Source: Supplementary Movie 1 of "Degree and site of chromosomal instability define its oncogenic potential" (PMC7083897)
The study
The authors built mice carrying Cre-inducible mutations (T649A, "TA", or kinase-dead D637A, "KD") in the spindle assembly checkpoint kinase Mps1. Combining these alleles with each other and with wild type is meant to give a graded series of chromosomal instability, whose part in intestinal tumour formation they then study.

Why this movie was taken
It belongs to the basic characterisation of the alleles in cultured cells. The cells are mouse embryonic fibroblasts immortalised with large T and small T, genotype CiMKi WT/WT;Rosa26-CreERT2, that is, the wild-type Mps1 genotype of the series. They were filmed from 56 h after addition of 4-hydroxytamoxifen, which activates Cre. The single greyscale channel is H2B-mNeon, which marks chromatin. Single panel, widefield, 20x objective, 37 °C; the methods give 16 h of imaging, but the frame interval and the time span of this file are not stated. No clock or scale bar is visible in the frames supplied.

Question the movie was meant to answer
How do these cells go through mitosis, how long does it take, and how are their chromosomes divided between the daughter cells?

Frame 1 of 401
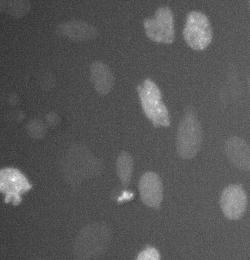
These are mouse embryonic fibroblasts whose chromatin is marked by H2B-mNeon, a histone built into nucleosomes, so nuclei and, later, condensed chromosomes can be followed through division. In mitosis, Mps1 works at kinetochores that lack proper microtubule attachment. It phosphorylates KNL1 and so recruits the Bub and Mad proteins, whose inhibitory complex restrains APC/C-Cdc20, keeping sister chromatids together until every chromosome is attached. Mps1 also helps correct faulty attachments. These cells carry the wild-type genotype, so the checkpoint should be intact and they set the reference for the mutants. Large T disables p53 and Rb, however, so abnormal nuclei may persist and keep cycling even here.

Nearly all the cells are now in interphase: their nuclei are oval, smooth-edged and decondensed, and several show bright foci that are probably chromocentres, the clustered pericentromeric heterochromatin typical of mouse. Nuclei differ widely in H2B signal, most likely through uneven reporter expression and focus rather than DNA content alone. One nucleus is notched and another is large and lobed with small protrusions, suggesting earlier division errors or nuclear deformation. One small, compact, irregular chromatin mass could be a pyknotic remnant or a mitotic plate seen edge-on; its small size favours the remnant, and later frames should decide.

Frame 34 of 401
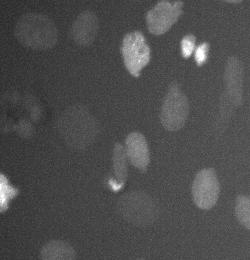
One fibroblast completes chromosome segregation here, and it does so cleanly. Its oval nucleus is still intact at frame 10. By frame 11 the chromatin has condensed into a ragged prometaphase cluster, by 13 it forms a compact metaphase plate, and at 18 it splits into two similar masses with no visible laggard or bridge. That order fits a working checkpoint: Mps1 signalling presumably fell silent as kinetochores attached, letting APC/C-Cdc20 trigger securin and cyclin B destruction and separase cleave cohesin. Nuclear envelope breakdown to anaphase therefore took about 7–8 frames, or 17–19 minutes if the file spans the full 16 h, with the plate held for some 4–5 of them.

The sister nuclei have since dimmed and swollen slightly as their chromatin begins to decondense, and they have moved closer together, probably as the daughters respread after cytokinesis, which H2B cannot show.

The small compact mass never aligns or divides, supporting a pyknotic remnant. The lobed and notched nuclei remain in interphase, changing only shape.

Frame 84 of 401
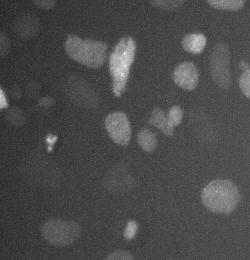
The population is cycling briskly. The teardrop nucleus turns granular at frame 63, is a prometaphase cluster at 64, forms a tight plate by 66 and splits at 68; two similar daughter nuclei are reforming by 76 and spread apart by 84. A dim neighbour is still whole at 35, ragged at 36, aligned by 39 and in anaphase at 42. Another cell is ragged at 46 and segregates at 50–51. Nuclear envelope breakdown to anaphase thus took about 5–7 frames in all three (12–17 minutes if the file spans 16 h). A further dim nucleus condenses at 80–81, holds a plate at 82–83 and is broadening into anaphase at 84. No laggard or bridge is visible, though small errors could be missed. Such speed suggests that attachment is efficient and the checkpoint soon satisfied; it does not test whether the checkpoint can hold an arrest.

The earlier sisters separate, swell and dim as their chromatin decondenses, probably with nuclear import resumed.

The cluster of small, dim nuclear bodies persists undivided, consistent with a multimicronucleated cell from an earlier faulty mitosis. The pyknotic remnant stays clumped.

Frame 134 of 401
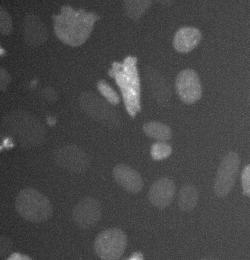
The wild-type cells keep dividing quickly. The oval fibroblast below the bright tapered nucleus is still decondensed at frame 84, a ragged chromosome ring at 85, a metaphase plate from 87 to 89 and two compact, similar masses at 90. Nuclear envelope breakdown, alignment and anaphase therefore all fit within about 5–6 frames, 12–14 minutes if the file spans 16 h, with no visible laggard or bridge.

By 101 the sisters have rounded and dimmed as chromatin decondenses, then they elongate, probably as the daughters flatten. One sister overlaps the tapered nucleus from 109 to 126 but is separate again at 134, so the apparent lobe was overlap, not fusion. The broad plate seen at 84 splits at 85, and its two small masses become dim nuclei.

The tapered nucleus and its bean-shaped neighbour stay in interphase but develop notches and pointed corners, suggesting cytoskeletal forces acting on a deformable lamina. They have probably not failed a division here.

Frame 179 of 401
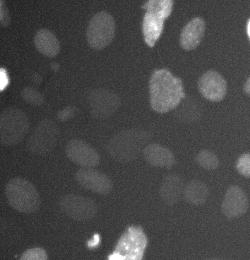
Another wild-type fibroblast, near the right edge, divides cleanly. Its nucleus is whole at 148, and at 149 its chromosomes form a ring, the rosette seen when looking down the spindle, probably with spindle microtubules filling the chromatin-free centre. By 151 the ring has become an edge-on plate, so the spindle has probably tilted into the imaging plane, and at 154 two similar masses part with no visible laggard or bridge. Nuclear envelope breakdown to anaphase took about 5–6 frames (12–14 minutes if the file spans 16 h), and the sisters decondense by 179.

At the lower edge, an oval nucleus turns ragged at 166 and gives way to an intensely compact, plate-like mass by 170 that dips out of view after 174. The curved body at 179, with a second bright mass beside it, could be anaphase, but death is not excluded.

The large lobed nucleus stays in interphase, trailing a long tail at 164 and rounding up by 171 without dividing. The tapered nucleus extends a spike toward where it later travels. Both support reversible deformation by migration forces rather than failed division.

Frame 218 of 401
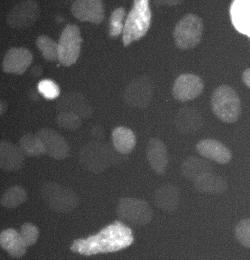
Four wild-type fibroblasts are in or just past mitosis, and none shows a visible laggard or bridge. Most telling is the large notched nucleus at the centre. Its chromatin becomes granular by frame 187–188, congresses at 189 into one compact mass and splits at 193, about 5–6 frames after envelope breakdown. The two masses match closely in size and brightness at 194–196. They then decondense out of step: the lower one swells and dims by 198–200, the upper one only by 204–206, before both become similar smooth nuclei by 218. An indented nucleus therefore did not prevent a bipolar division.

A left-edge cell is ragged at 187, aligned at 188 and separates into parallel bars at 192, and one near the tapered nucleus is ragged at 185 and separates at 189; both took about 4–6 frames (10–14 minutes if the file spans 16 h).

The lower-edge pair left uncertain at 179 decondenses into two nuclei, so it was anaphase, not death. It had stayed condensed and unsplit for at least 8 frames. By contrast, the intensely compact body at the left, blunt and bar-like around 190 but otherwise rounded, never separates or decondenses over 39 frames. It is more likely pyknotic than checkpoint-arrested, but H2B alone cannot exclude arrest.

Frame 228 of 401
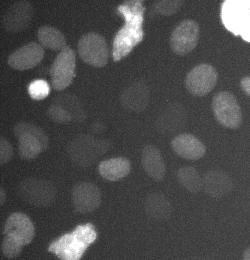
No fibroblast visibly enters mitosis or anaphase in these 10 frames (about 24 minutes if the file spans 16 h). In an asynchronous population where mitosis is brief, such a lull is expected and does not suggest a checkpoint delay. The nuclei instead travel and turn in interphase: the smooth central nucleus changes from upright to transverse as it moves, probably carried by cell migration and cytoskeletal coupling to its envelope. A dim nucleus below it becomes rounder while moving, but its chromatin stays even, so there is no sign yet of prophase.

The two dim nuclei at the right overlap most at 223 and lie side by side by 228, so they passed over each other rather than fusing or dividing. The tapered nucleus now merges in outline with its smaller neighbour, most likely overlap again.

The compact body at the left rounds into a smooth, bright sphere without forming a plate or separating, which further favours pyknosis over arrest.

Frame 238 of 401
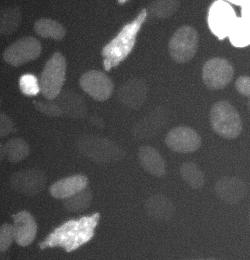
The wild-type fibroblasts remain in interphase, with no visible mitotic entry or anaphase across these 10 frames (about 24 minutes if the file spans 16 h). Migration instead sorts out several overlaps. The tapered nucleus pulls clear of its smaller neighbour by about 233, confirming overlap rather than fusion, and the stacked pairs at the left and lower left separate without their chromatin condensing. Meanwhile the smooth central nucleus slides across the rounder dim nucleus. That dim cell still shows no sign of prophase.

The tapered nucleus straightens into a spindle and the lower lobed one stretches, while bright foci, probably chromocentres, remain visible in both. This fits cytoskeletal tension reshaping an intact interphase nucleus.

The compact body's spherical shape was brief: it becomes angular from 230, so roundness is weak evidence for pyknosis. Its failure to align or divide remains the better argument. A faint speck beside it from about 235 may be a shed fragment. The overexposed chromatin at the upper right reveals lobes around a gap, perhaps a ring-shaped or multilobed nucleus, but saturation hides its internal organisation.

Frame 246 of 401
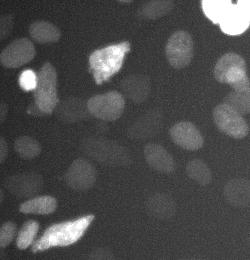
The wild-type fibroblasts stay in interphase over these 8 frames (about 19 minutes if the file spans 16 h), with no visible plate or anaphase, so they add no mitotic timing. Migration continues to reshape their nuclei. The tapered nucleus draws in its long end, mostly between 239 and 241, and becomes short and broad as it travels, while the lower lobed nucleus stretches into a smoother spindle. Bright foci persist in both, arguing against mitotic condensation. Local release and build-up of cytoskeletal tension is the likely cause.

The overlapping pair above the lobed nucleus separates into two undivided nuclei. At the right edge, a small nucleus slides over its larger neighbour; their summed H2B signal makes the bright patch, so it need not mean condensation.

The compact body rounds again but does not divide. The faint speck moves away from it and keeps pace with the adjoining dim nucleus, weakening my shed-fragment suggestion; a micronucleus is possible, as is debris.

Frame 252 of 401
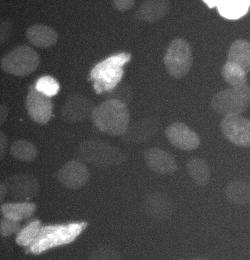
The wild-type fibroblasts remain in interphase, with no visible mitotic entry or anaphase over these 6 frames (about 14 minutes if the file spans 16 h). Another smooth nucleus, now central just below the tapered one, rounds up and broadens; the smooth nucleus followed until now has moved to the lower left. The broadening nucleus gains about a fifth in area and dims by about an eighth, so its total H2B signal hardly changes. This fits a flattening or reorienting nucleus better than condensation, which should make the signal granular and more concentrated. Rounding can precede mitosis, so this cell is worth following.

The compact body crosses over the adjoining nucleus, which shortens from a long ellipse to a broad oval without dividing. The body's long axis turns from upright to transverse on the way, and a shallow indentation appears by 252. A loosely attached corpse tumbling over a moving cell would explain this, although a rounded, arrested cell could also turn. There is still no anaphase separation.

A second faint speck keeps close to the shortened nucleus's edge, while the first now trails less tightly; micronuclei remain possible, but neither is established. The tapered nucleus draws out its pointed end again, supporting repeated, reversible deformation.

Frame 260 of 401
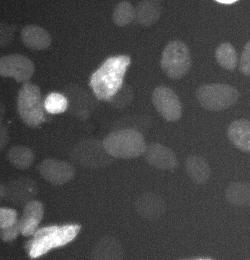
The wild-type fibroblasts remain in interphase, with no plate or anaphase over these 8 frames (about 19 minutes if the file spans 16 h). The smooth central nucleus, worth following because rounding can precede mitosis, instead flattens back into a transverse oval as it travels, its chromatin still even. Its rounding was therefore reversible reshaping or reorientation, probably driven by migration, not mitotic entry.

The compact body slides off the adjoining nucleus, which lengthens again, and its indentation fades as it becomes nearly round. The indentation was therefore no start of anaphase. A loosely attached corpse still fits best, though a turning, arrested cell is not excluded. One faint speck still hugs the adjoining nucleus's edge and the other still roughly accompanies it, so micronuclei remain possible.

The tapered nucleus fills in its notches while keeping its bright foci, again showing reversible deformation. At the right edge, the small nucleus pulls clear of its neighbour and loses its bright patch, confirming that overlap produced the extra H2B signal.

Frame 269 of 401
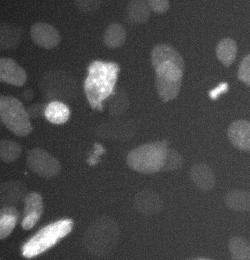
The wild-type fibroblasts re-enter mitosis, and one aligns its chromosomes very fast. The right-hand oval nucleus is intact at 265 and slightly shrunken at 266. By 267 its chromatin forms a granular ring, and by 269 a tight edge-on metaphase plate. The envelope probably broke down around 266–267, so congression took about 2–3 frames (5–7 minutes if the file spans 16 h). In other cells, prometaphase chromosomes often ring the nascent spindle, which speeds microtubule capture; that probably applies here. Anaphase has not begun, so full mitotic timing must wait.

The dim nucleus beside the smooth central one, still broad at 267, is a ragged two-lobed mass by 269. This is most likely prometaphase, since the lobes are irregular and not cleanly separated.

The compact body enlarges slightly and its chromatin becomes mottled instead of uniformly bright. Modest swelling weakens my pyknosis reading; partial decondensation is possible, though swelling of a dying nucleus or a focus change could look similar.

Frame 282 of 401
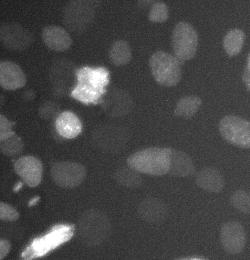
Three wild-type fibroblasts divide in this interval with no visible laggard or bridge. The right-hand cell's metaphase plate splits into two parallel chromatid sets by 271, and one daughter is already a small oval nucleus by 282. Envelope breakdown to anaphase therefore took about 4–5 frames (10–12 minutes if the file spans 16 h), short for fibroblasts, so the assumed frame interval may be too small. The dim cell's ragged mass was indeed prometaphase: it tightens into a plate at 270, segregates at 273, and its daughters travel apart while decondensing. At the lower left, another ragged mass at 277–278 aligns by 280 and separates at 281. Anaphase thus follows alignment within about one to three frames, suggesting that inhibition of APC/C-Cdc20 lifts quickly once kinetochores attach.

The compact body keeps enlarging into a smooth oval with bright foci, like an interphase nucleus, so my pyknosis reading now looks doubtful. A rounded cell respreading, or one leaving mitotic arrest undivided, could explain it.

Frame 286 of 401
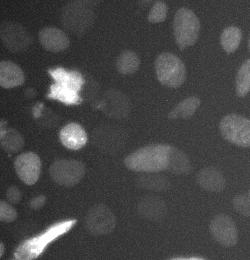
Another wild-type fibroblast enters mitosis and gathers its chromosomes within a few frames. The dim nucleus between the bright tapered one and the former compact body is smooth at 282 and mottled at 283, a ragged two-part cluster at 284 and a narrow bar at 285, most likely an edge-on metaphase plate. Envelope breakdown probably fell around 283–284, so congression again takes about 1–2 frames. The bar is slightly broader at 286, but the chromatids have not visibly separated.

The lower-left sisters turn from condensed bars into larger, dimmer, rounder nuclei within about 4 frames (10 minutes if the file spans 16 h). This probably reflects falling Cdk1 activity, envelope reassembly and resumed nuclear import.

The former compact body stays round with distinct bright foci, further supporting a living interphase nucleus. The tapered nucleus, now broad, gains a deep notch and sharp corners as it moves, without dividing, consistent with cytoskeletal deformation.

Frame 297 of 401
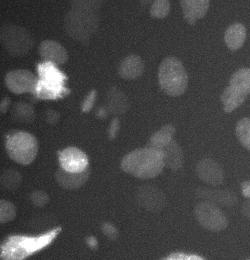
Mitoses now cluster among the wild-type fibroblasts, probably by chance: two cells divide and two more reach metaphase. Beside the lower lobed nucleus, now drawn out to a point, a dim nucleus still whole at 286 becomes a chromosome ring at 287–288, an edge-on plate at 290 and two parallel chromatid sets at 291. Envelope breakdown to anaphase therefore took at most about 5 frames, matching the earlier fast cells. The sisters lie well apart by 293, then draw closer as they round and decondense, perhaps as the daughters respread.

The bar seen at 286 was indeed metaphase; it has split into two masses by 288, now small, dim nuclei. Neither division shows a visible laggard or bridge.

The two parallel bars beside the notched tapered nucleus are not anaphase sisters. One forms from a ragged cluster at 293, the other from a separate nucleus that is ragged at 295, so each is probably its own metaphase plate. The bright patch near them predates both, so it is unlikely to be an unaligned chromosome.

The former compact body keeps its foci while sliding over a neighbour, consistent with interphase.

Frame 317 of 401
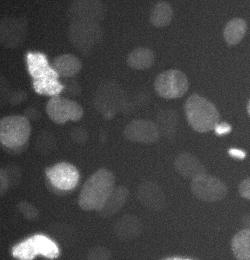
Three wild-type fibroblasts segregate their chromosomes here, with no visible laggard or bridge. Each bar beside the bright tapered nucleus has become a pair of smaller masses by 300, and these dim into small nuclei by 304, confirming two separate metaphase plates.

The right-edge cell is intact at 307, granular at 308, an intensely concentrated plate from 310 to 313, then parallel chromatid sets at 314 that lie well apart by 317. Envelope breakdown to anaphase onset thus took about 5–6 frames (12–14 minutes if the file spans 16 h). The plate turns by about 20–30 degrees while still unsplit, so the spindle probably rotated during metaphase, perhaps through astral microtubules pulled by cortical dynein.

The round nucleus near it acquires a bright stripe from 310. Its chromatin still fills the nucleus, so an envelope fold or aligned chromocentres fits better than a metaphase plate.

The tapered nucleus lengthens, and the lower lobed one retracts its pointed tail, both without dividing.

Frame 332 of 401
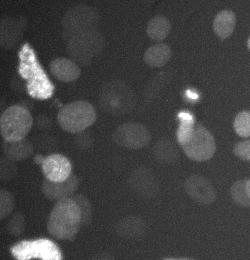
The striped round nucleus turns out to have been close to mitosis. Its stripe fades by 322 as the nucleus shrinks, and by 325 the chromatin is compact and granular. It forms a square prometaphase cluster at 326, a plate from 327 to 330, and two parallel sets at 331, with no visible bridge or laggard. Envelope breakdown to anaphase therefore took about 6 frames (14 minutes if the file spans 16 h), like its neighbours. The stripe may have been an envelope fold, since dynein creases the envelope at prophase in other cells, but that is a guess.

The lower chromatid mass overlaps the tip of a daughter from the previous division. That daughter's chromatin decondenses by 322, then its nucleus is drawn into a curved finger against its larger neighbour, probably squeezed as the cell respreads.

In the lower-right corner another nucleus turns granular by 322 and brightens, but leaves view before its outcome is clear. A small dim body now persists beside the round nucleus with bright foci; it could be a bleb, a micronucleus or an overlapping neighbour.

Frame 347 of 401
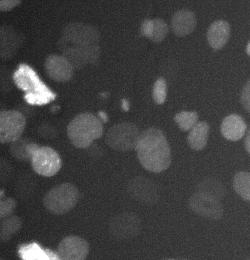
Another wild-type fibroblast completes a fast mitosis. The broad, dim nucleus near the field's centre is still decondensed at frame 340 and ragged at 341. At 342 its chromatin forms two short parallel strips, from 343 to 345 a single narrow plate, and at 346 two similar masses part, with no visible bridge. Because the plate follows the strips, the strips were probably prometaphase chromosomes ringing the spindle in side view, not anaphase sisters. Envelope breakdown to anaphase thus took about 5–6 frames (12–14 minutes if the file spans 16 h). A faint body nearby was already present at 335, so it is unlikely to be a laggard; a micronucleus or debris is possible.

The sisters at the right dim and enlarge within about 10 frames as their chromatin decondenses, one elongating as it travels. The finger-like nucleus of the earlier daughter fills out to an oval by 342, so its squeezing was reversible.

At the top, an incoming nucleus overlaps another, explaining their bright patch without condensation.

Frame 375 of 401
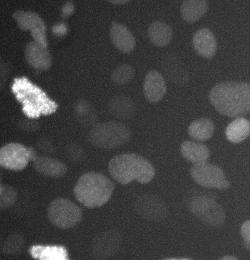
One wild-type fibroblast near the top left now spends much longer in mitosis and divides its chromosomes three ways. Its broad, creased nucleus is whole at 348, a prometaphase ring at 349 and a compact bar at 351–352. The bar does not split; from 353 it becomes irregular and by 361 roughly Y-shaped, as a plate shared by three poles would look. At 366–367 it breaks up, by 368 three masses of unequal brightness lie where the single one was, and at 369 they move apart. One leaves the field by 371; the other two decondense. Envelope breakdown to anaphase took about 18 frames (43 minutes if the file spans 16 h), against 4–8 for most neighbours. A functioning checkpoint delaying APC/C-Cdc20 while attachments are unresolved would explain the delay, but once satisfied it does not stop a multipolar anaphase. Extra centrosomes are the likely cause: in other mouse embryonic fibroblasts made tetraploid, loss of p53 raises multipolar mitosis from about 1% to 33% (PMC3208627), and large T disables p53 here. The centrosomes and ploidy of this cell were not imaged.

The central sisters decondense into dim nuclei within about 10 frames. The two large central nuclei cross and separate undivided. A dim neighbour slides past the nucleus with foci, but the small attached body remains, so bleb or micronucleus still fits.

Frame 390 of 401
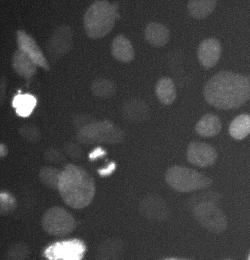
The large notched fibroblast near the field's centre divides. Its chromatin turns granular at 378–379, breaks into coarse condensed clumps by 380, forms a plate by 382–383 and has two separated chromatid sets at 390. Envelope breakdown to anaphase took about 10 frames (24 minutes if the file spans 16 h), nearly twice the usual time here. The plate grows a hooked arm at 384–386 that is drawn back in by 388, so some chromosomes probably aligned late, and anaphase follows only after that, as a working checkpoint would require. A faint speck between the separating sets, not visible outside the plate at 389, could be a lagging chromosome, a small error possible even with a working checkpoint, which does not detect every merotelic attachment; later frames should show whether it rejoins a daughter.

The very bright angular nucleus is the tapered one followed since the start. It contracts sharply, to about half its area between 386 and 390, with a small speck beside it. Its previously mottled chromatin favours mitotic entry, but pyknosis is possible because saturation hides chromosome detail.

At the top left, one product of the tripolar division remains identifiable, dimming as it decondenses.

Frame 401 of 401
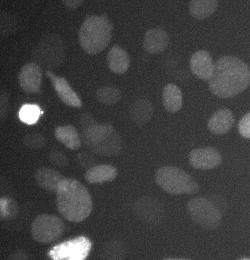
The notched fibroblast finishes dividing as the movie ends. Its chromatid sets move apart and lose much of their brightness by frame 394, then swell more slowly into smooth, similar-sized nuclei by 401, as expected when Cdk1 activity falls and the envelope reassembles. The faint speck stays midway between the daughters through 393, then lies over a dim neighbouring body, where specks persist to about 399; it does not visibly rejoin either daughter. A lagging chromosome left as a micronucleus fits best, but the dim body and debris prevent certainty.

The tapered nucleus, now very bright, stays compact without dividing for about 13 frames (31 minutes if the file spans 16 h), more than twice the usual mitosis here. Its knobbly outline, with a second speck appearing at 397–399, could be unaligned chromosomes holding the checkpoint on; by 401 it is a smoother disc with one speck. That could be late alignment seen down the spindle, or pyknosis, and saturation prevents a choice.

Overall, these wild-type cells mostly align chromosomes quickly and divide them evenly, with one tripolar division and occasional delays or possible small errors.

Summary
Wild-type fibroblasts pass through rapid mitoses separated by long interphases, when their nuclei travel, overlap and deform. As the envelope breaks down, H2B-mNeon chromatin condenses into ragged clusters or rings, aligns into a plate and separates into two sets. This order fits Mps1 holding back APC/C-Cdc20 until kinetochores attach, although neither protein was imaged. Twenty-three divisions could be followed to anaphase: eleven between frames 11 and 194, none from 218 to 260, then twelve from 266 to 390. Envelope breakdown to anaphase took about 4–8 frames in twenty of them, mostly 5–6 (12–14 minutes if the file spans 16 h). Three were slower: a lower-edge cell (8–12 frames from 166), a notched cell with a late-aligning arm (about 10 frames, 380–390) and a cell that took about 18 frames and then divided three ways (349–369). Sister nuclei swelled and dimmed within about 10 frames, consistent with Cdk1 inactivation and envelope reassembly. The tapered nucleus, in interphase from frame 1, condensed at 386–390 and remained compact and unresolved at 401.

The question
The movie answers it largely. It shows the route clearly: condensation, alignment, then in 22 of 23 divisions two main chromatin masses, with no visible bridges. The best evidence is frames 84–90, 265–271 and 325–332. One division was plainly abnormal: three unequal masses leave one Y-shaped plate at 366–369. Another left a speck between its daughters (390–393), probably a lagging chromosome. Widefield imaging at 20x would miss smaller errors. Duration is reliable only in frames. The interval is not stated, and nuclei move no less per frame here than in the kinase-dead companion movie, which has half as many frames, so 16 h for this file is unconfirmed. In that mutant movie some cells leave mitosis as one undivided mass within about 10 frames, a failure rare or absent among the mitoses followed here. This movie alone, without a spindle poison, cannot show that the checkpoint can sustain arrest.

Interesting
1. The slow cell kept an irregular, Y-shaped plate before a tripolar anaphase (353–369). The three-way split is clear; extra centrosomes, perhaps after tetraploidy, are the likely cause, because p53 loss greatly increases multipolar mitosis in tetraploid mouse fibroblasts (PMC3208627) and large T disables p53 here. A centrosome marker with DNA content measurement would test it.

2. A compact chromatin body entered view at 177 already condensed, stayed undivided to about 267, then enlarged by 282 into a nucleus-like oval with bright foci, carrying a small attached body from about 298. It could be a cell leaving prolonged mitotic arrest undivided, but mitotic entry was not seen. Confidence is low to moderate; pyknosis fits the recovery poorly. A cyclin B1 reporter with a membrane marker, then DNA content measurement, would test it.

3. The tapered nucleus repeatedly extended and withdrew points from frame 1 while keeping its foci, then shrank to half its area at 386–390 and stayed knobbly and undivided for about 13 frames. Migration forces on a soft lamina probably explain the shape changes, with moderate confidence. The final condensation looks more like delayed mitosis than death, with low confidence. A longer, unsaturated movie with a cyclin B1 or caspase reporter would decide.

4. A round nucleus carried a bright chromatin stripe from 310, lost it as it shrank by 322, and reached metaphase by 327 (stripe visible at 317). Dynein may have creased its envelope before breakdown. The sequence is clear, but the cause is a guess from one cell. Lamin and centrosome markers in 3D, with dynein inhibition, would test it.

